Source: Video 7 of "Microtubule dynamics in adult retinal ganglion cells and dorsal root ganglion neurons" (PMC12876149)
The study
The authors culture retinal ganglion cells and dorsal root ganglion (DRG) neurons from the same adult female Sprague-Dawley rats, electroporate them with EB3-GFP, which marks the growing plus ends of microtubules, and compare microtubule growth in regrowing neurites of the two cell types.

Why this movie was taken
Mitochondria were filmed as a check on organelle transport and cell health after transfection. By its number and the text, this is the mitochondrial recording of DRG neurites paired with an EB3-GFP recording (Video 6); the file has no caption, so this match is inferred. Single greyscale panel: the bright signal should be MitoTracker Red CMXRos (50 nM, 15 min), not EB3. Spinning disk confocal, 100x oil objective. DRG cultures were recorded 1 to 3 days after plating. The methods state one frame every 3 s for 3 min, but this file has 81 frames, so its true interval is uncertain. No clock or scale bar is printed.

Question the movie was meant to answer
How are mitochondria shaped and distributed in these neurites, and do they move, in which direction and how fast?

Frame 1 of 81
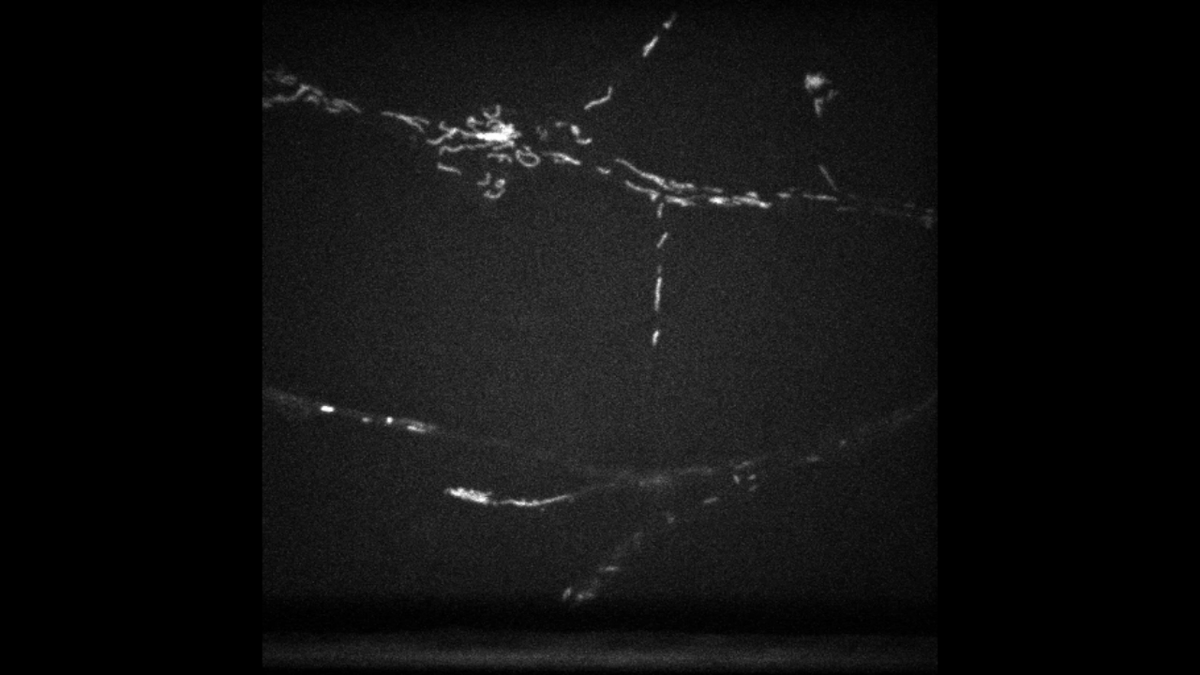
These neurites, regrown by adult DRG neurons after dissociation and plating, carry mitochondria that supply ATP and buffer calcium far from the soma. MitoTracker Red CMXRos accumulates in mitochondria with a membrane potential, so the bright threads report organelles that were polarised when loaded. In axons generally, microtubules point their plus ends outward; kinesin-1, coupled through Miro and TRAK, carries mitochondria outward and dynein returns them [PMC10011603], while anchoring holds many in place. The recording will test whether this traffic runs in transfected cells.

At this moment the mitochondria are mostly discrete rods and threads aligned with the neurites, as expected if parallel microtubules guide them. The thick upper neurite holds several side by side, whereas its thin side branch holds a sparse single file with long empty stretches, probably because it is too narrow for more. Mitochondria crowd into one region of the main neurite, where they spread sideways, curl and even form a ring. The paired EB3-GFP recording of the same field (Video 6) shows a broad, flattened swelling here, edged with filopodia and filled with splayed and looping microtubules. Rings can also signal stress, but the many elongated mitochondria argue against general fragmentation. The lower neurites look fainter partly because they lie out of focus.

No soma is visible, but most EB3 comets in that recording grow along the main neurite from the side-branch junction toward the crowded region and beyond it, and toward the free tips of the side branch and the lower fork. Outward therefore probably runs in those directions. One frame cannot show movement.

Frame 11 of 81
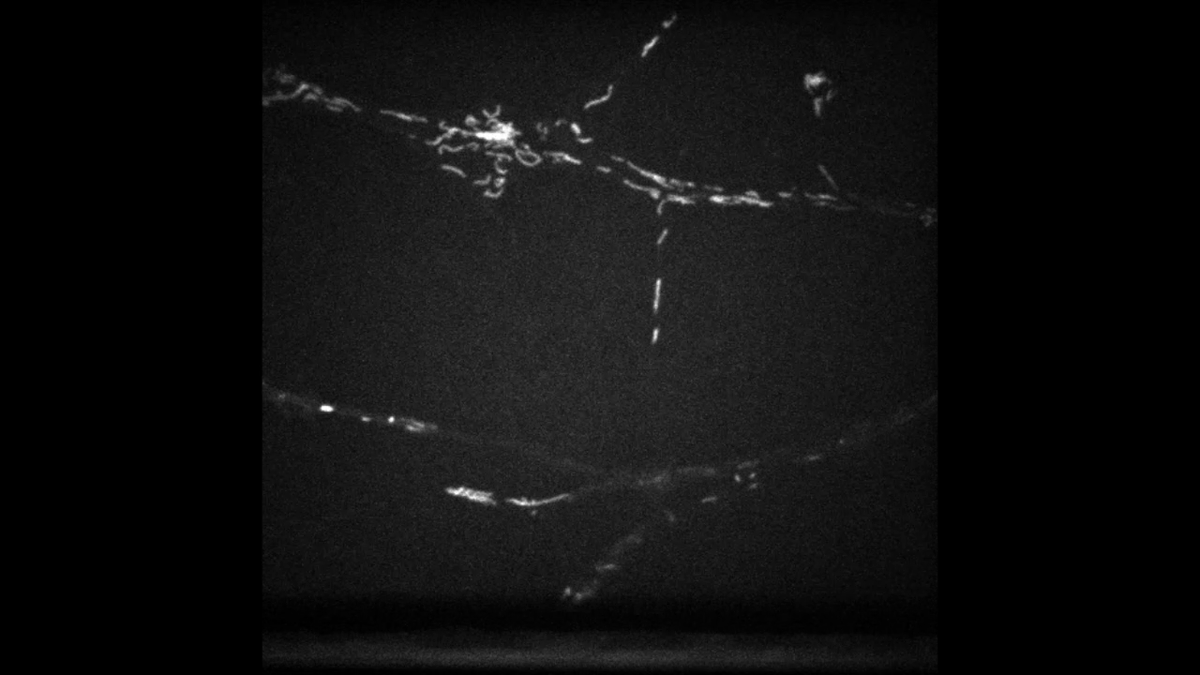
Most mitochondria in these neurites are held in place while a few are carried along the main neurite. The well-separated rods in the thin side branch barely shift, as do the ring and much of the bright cluster. This fits anchoring, for example by syntaphilin as known from other axons, or motors that are bound but inactive.

Two mitochondria make short, fast runs. In the first frames, one arm of a forked mitochondrion at the end of the crowded region farther from the side branch comes free and slips into the crowd. Around frames 5 to 9, a short rod emerges from the threads beyond the side-branch junction, glides about its own length away from the cluster and stops just beneath another rod, while that neighbour stays put. Both travel against the main direction of EB3 comets in the paired recording, so dynein probably pulls them inward.

In the crowded region, a short rod at the lower edge slides a little along the neurite, and a curved mitochondrion appears just above the curled ones within one frame interval, probably swung there by a motor on less parallel tracks.

In the lower neurite, a gap opens early in a bright thread. Fission or separation of touching neighbours could explain it. At the nominal rate this covers about 30 s, too uncertain to give speeds.

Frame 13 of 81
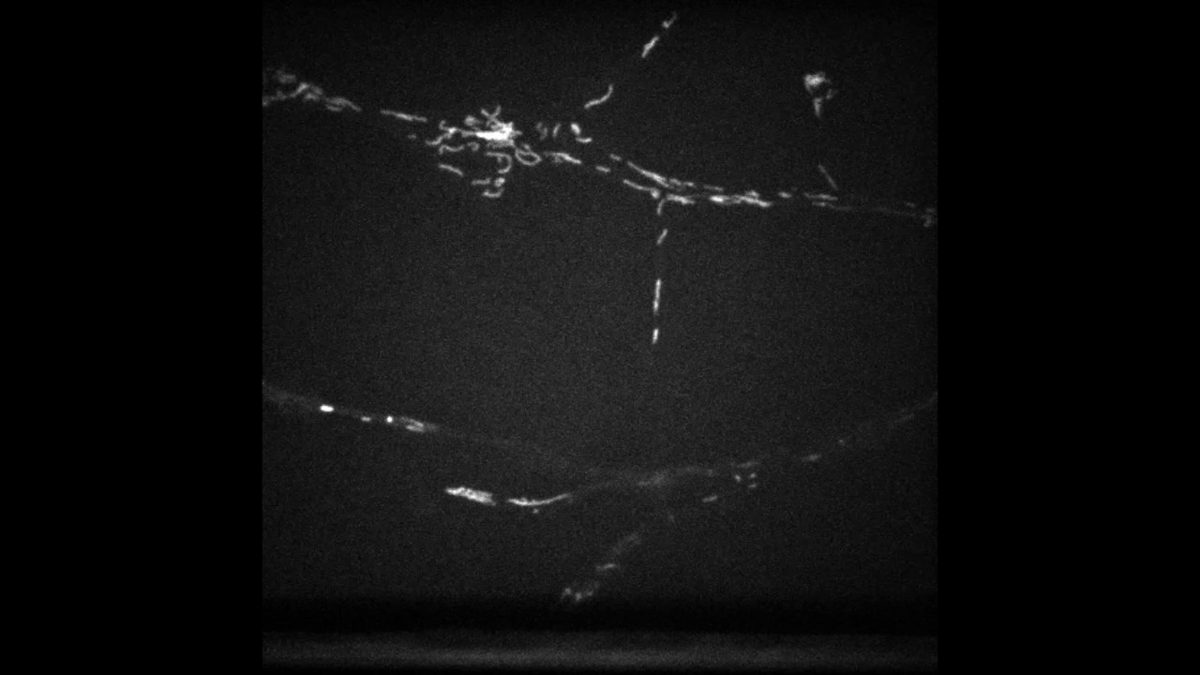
Mitochondria in the crowded region keep bending and turning, while those in the narrow neurites remain held. Below the bright cluster, beside the ring, a small curl becomes a larger hook with a long arm by the current frame. One organelle may have been drawn out by motors pulling at one end, or a neighbour may have slid against it. Fusion cannot be inferred from contact alone at this resolution.

Between the cluster and the oblique branch, an arched mitochondrion gives way within one frame interval to a short upright rod lying across the neurite, probably the same organelle swung round. That orientation fits the splayed microtubules of this swelling; actin or membrane movement could also turn it.

The ring and the side branch's well-separated rods hold their positions, and the rod that ran beyond the side-branch junction stays parked beneath its neighbour, so this interval is local remodelling without a long run.

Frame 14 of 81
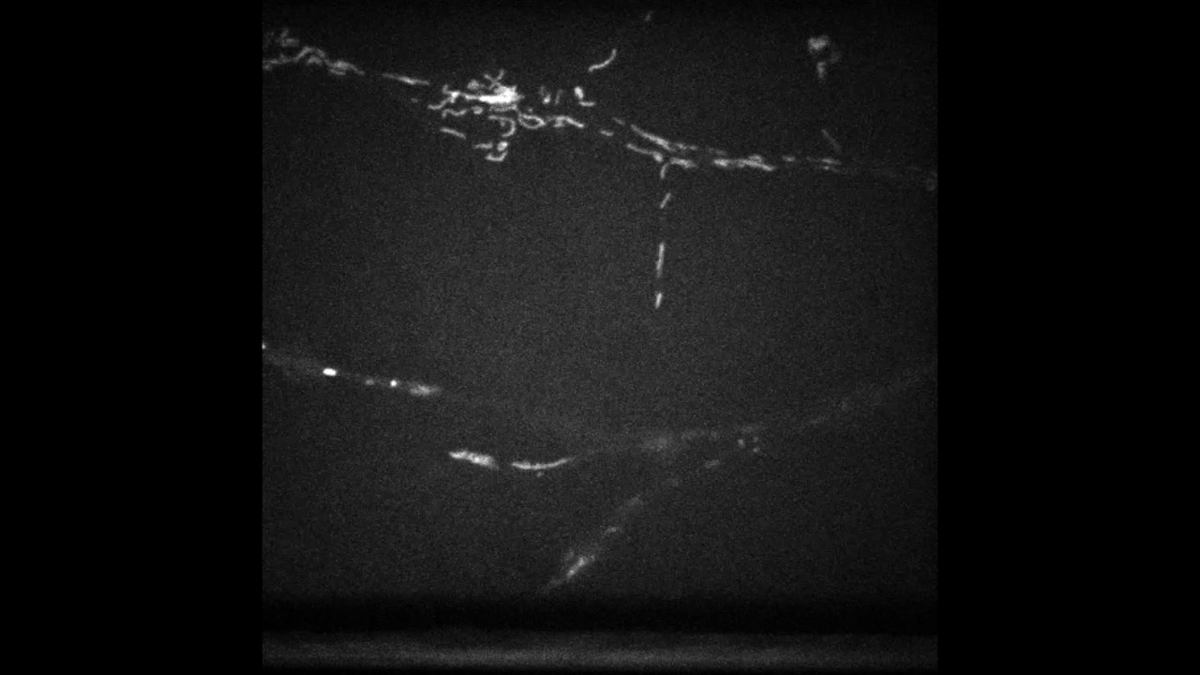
The mitochondria keep their places within these neurites; there is no long-distance run over this interval. The ring, the hook beside it and the rods along the side branch are all displaced by the same amount as mitochondria in the separate lower neurites. Motors in different neurites could not move their cargo in step, so the culture shifted relative to the objective, probably through stage movement. This displacement must be subtracted before any speed is measured.

The hook keeps its long arm, so the shape seen last time persists. The upright rod between the cluster and the oblique branch also remains across the neurite but dims as its neighbour sharpens; a small focus change explains this better than movement. The mitochondria along the right-hand part of the main neurite fade too, which should not be read as loss of membrane potential. The outer rods of the oblique branch have mostly left the imaged area, not been transported away.

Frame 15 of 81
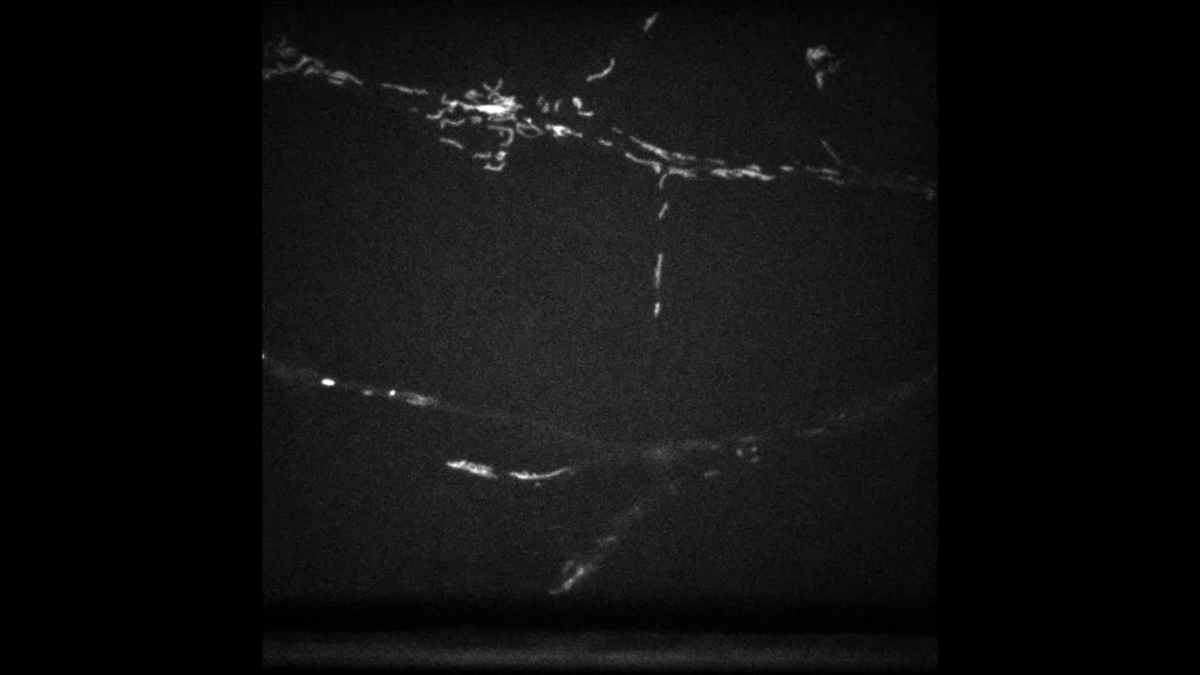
The mitochondria stay in place within the neurites, so anchoring still outweighs transport. All the neurites move back together, but only by about a quarter of the previous shift, so the culture settles at a new position relative to the objective. Equal displacement in separate neurites confirms that this is movement of the culture. The outer rod of the oblique branch comes partly back into view, so it had not been transported away. The well-separated rods in the side branch keep their order and spacing, and the hook keeps its shape.

The one candidate for local change lies just beyond the ring. There a wavy mitochondrial thread now shows a compact bright body with a thin tail, while its overall extent barely changes. It may have folded or been overlapped by a neighbour, but the ring dims and a spot on its edge brightens at the same time, so a focus change could produce much of this. It is not evidence for fusion or higher membrane potential. The upright rod still lies across the neurite and is clearer again, in keeping with its earlier dimming being a focus effect.

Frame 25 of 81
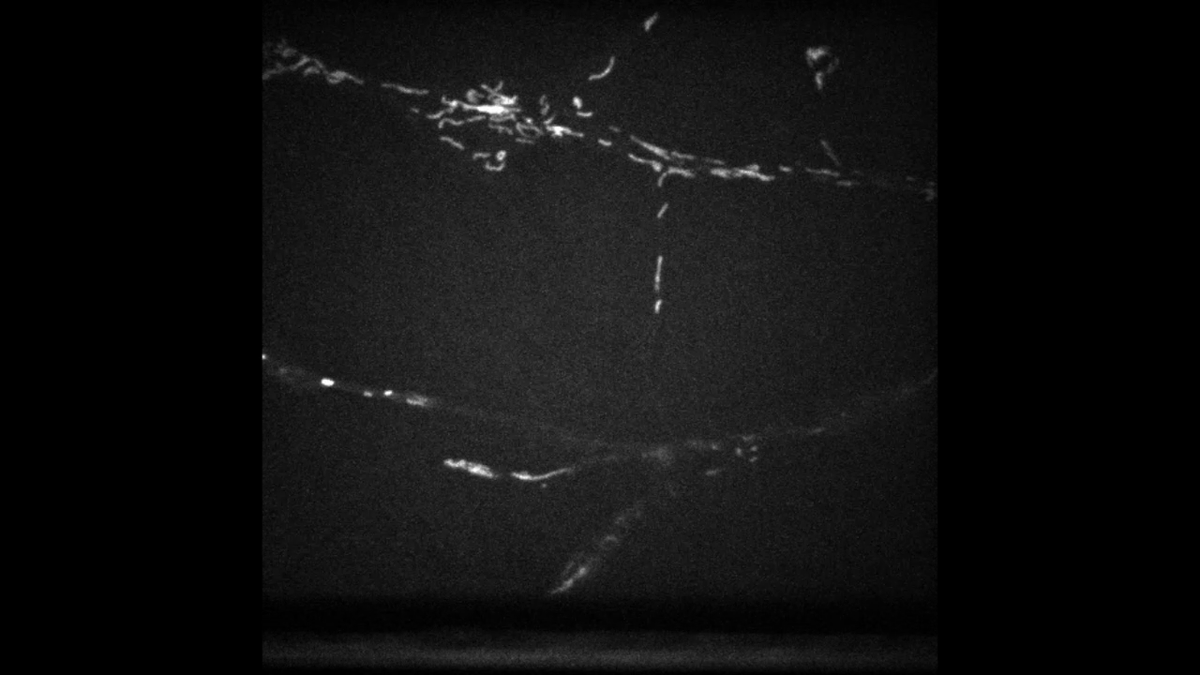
The crowded region keeps reorganising, and a mitochondrion makes a short move along the main neurite. The hook beside the ring keeps its arm for most of the interval, then swings away within about two frame intervals: it first slants beneath the ring and then lies there as a short lengthwise piece, while the small curl farther from the neurite stays put. The hooked mitochondrion was probably drawn back onto microtubules running along the neurite; its stationary neighbour shows a local pull rather than culture movement. Breakage or a tilt out of focus remains possible.

Soon afterward the upright rod is no longer distinct, and a slanted piece reaches toward the bright body beside the ring, perhaps the same organelle turning again. A curled form also becomes clear above the cluster.

Beyond the side-branch junction, the rod parked beneath its neighbour slides on, again away from the crowded region, and overlaps a dim mitochondrion ahead. Stop-and-go movement in one direction fits a motor that repeatedly engages and is held.

In the side branch, the gap between the long rod and its outer neighbour narrows by about a third, as the long rod edges toward the tip and the neighbour toward the branch base. In the lower neurite, a small bright mitochondrion creeps away from its elongated neighbour while the brighter one farther along holds still. Such slow displacement fits weak or opposed motor pulling.

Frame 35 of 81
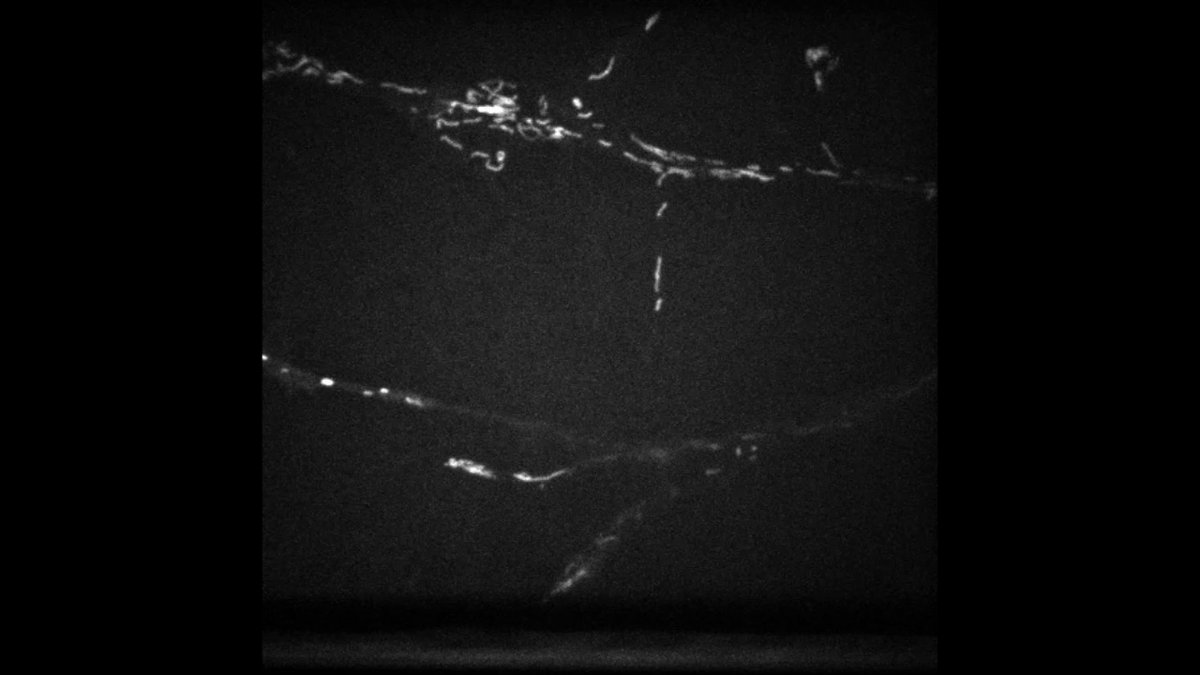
Two mitochondria now run in opposite directions along the main neurite, so its microtubules carry bidirectional traffic. Beyond the side-branch junction, a faint mitochondrion leaves its stop around frame 26 and travels about three of its own lengths away from the crowded region in roughly eight frames, the fastest run so far. Its path opposes that of most EB3 comets in the paired recording, so it is probably an inward run driven by dynein.

Between the oblique-branch junction and the side branch, a small mitochondrion scarcely moves at first, then slides more slowly toward the crowded region without turning back, while the short rod just below it holds still. That stationary neighbour rules out stage movement. This path follows the comets, so kinesin probably carries it outward, perhaps after release from an anchor. The end of a longer thread near the side-branch junction edges the same way, by sliding or stretching.

At the edge of the crowded region, the outer curl meets a short neighbour end to end, forming one S-shaped thread. Fusion would fit, but contact looks the same at this resolution.

In the lower neurite, the small bright mitochondrion continues its creep and narrows the gap to the dim one ahead. In the side branch, the outer rod creeps a little toward the branch base, which narrows its gap to the long rod again. Mobile and held organelles coexist; uncertain timing prevents absolute speeds.

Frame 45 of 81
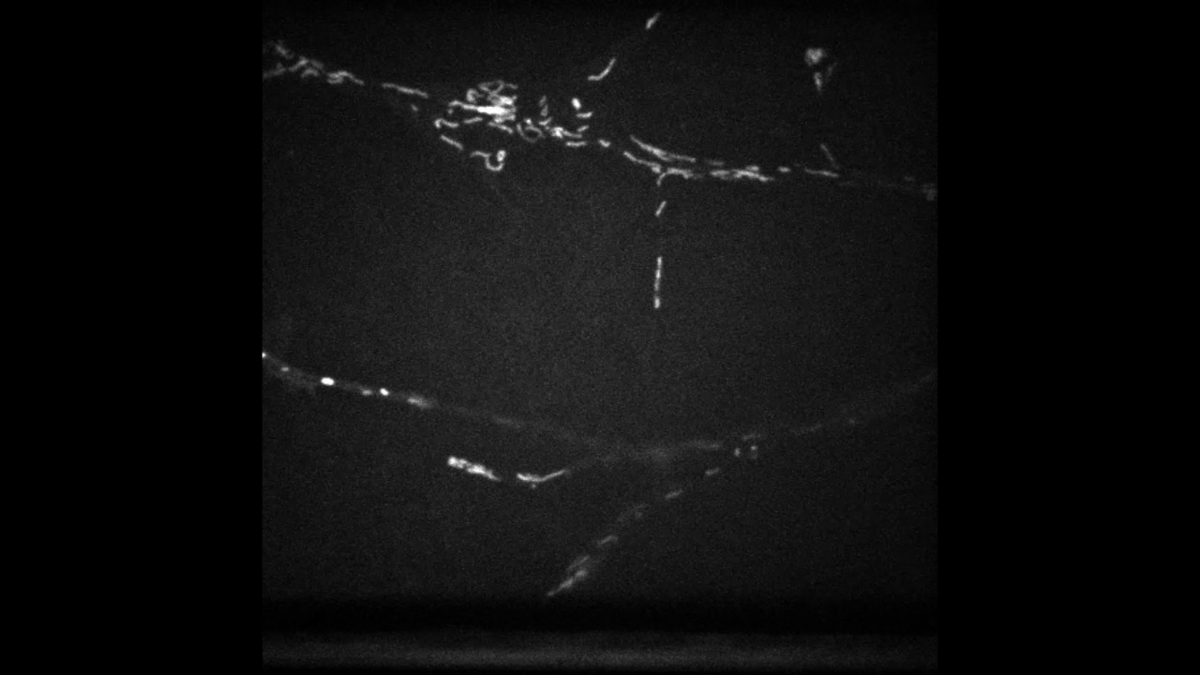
Mitochondria continue to move both ways along the main neurite, and a third run begins in the lower fork. A short rod emerges from beneath the bright body beside the ring, separates from it, and glides away from the crowded region toward the short rod that still holds still. Meanwhile, the small mitochondrion followed last time keeps going the other way and ends as a tilted piece near the cluster's edge. Opposite motion beside a fixed neighbour excludes stage movement. Most EB3 comets in the paired recording grow toward the crowded region here, so the emerging rod is probably pulled inward by dynein and the small one carried outward by kinesin. The rod may have been freed from a tether, split from the bright body, or be the former hook, which had last moved this way; overlap hides which.

In the lower fork, a small mitochondrion slips out of a dim stretch near one free tip at about frame 40 and runs away from the tip toward the fork point. EB3 comets there grow mainly toward the tip, so this too is probably dynein-driven, and neighbours on both sides stay put.

In the side branch, the gap between the long rod and its small outer neighbour narrows almost to contact, which does not show fusion. The small bright mitochondrion in the lower neurite barely advances, so its creep has paused, as intermittent motor pulling would predict.

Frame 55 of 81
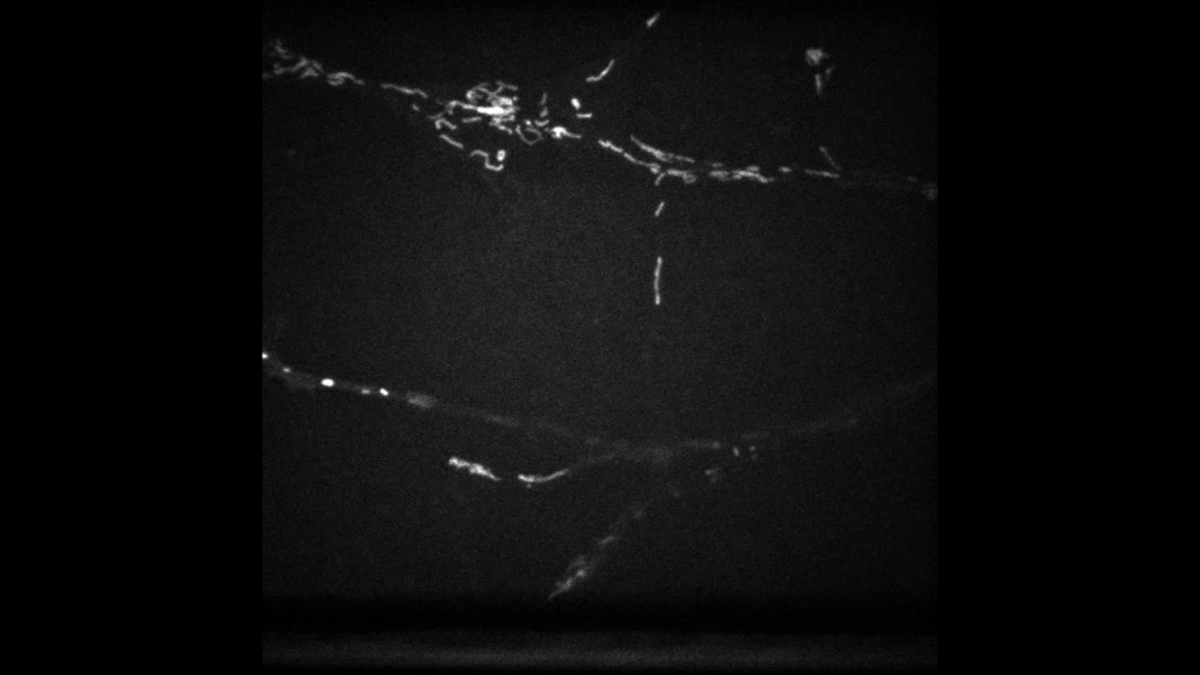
The neurite shows mitochondria meeting and passing on a shared path. The rod that left the bright body beside the ring keeps gliding away from the crowded region, closes on the short rod that had held still, and overlaps it as one compact bright spot. By the current frame an elongated piece extends past that spot, nearly joining the end of the long thread near the side-branch junction. Probably the mobile rod slid past its anchored neighbour on a nearby microtubule, so the neighbour did not block it. Brief fusion, or the neighbour being carried along, is also possible, and the bright spot is overlap rather than higher membrane potential. The rod advances in steps with pauses, on average about one and a half times as fast as EB3 comets travel in the paired recording, within the same frame interval.

The mitochondrion travelling the other way is no longer distinct, probably having merged visually with the bright body.

In the lower fork, the mitochondrion running from the tip covers its path three to four times as fast as comets travel there. It reaches a stationary short mitochondrion by about frame 49 and is no longer separable from it, perhaps docked or fused.

In the side branch, the gap between the long rod and its outer neighbour closes, consistent with contact or fusion. The lower neurite's small bright mitochondrion remains paused.

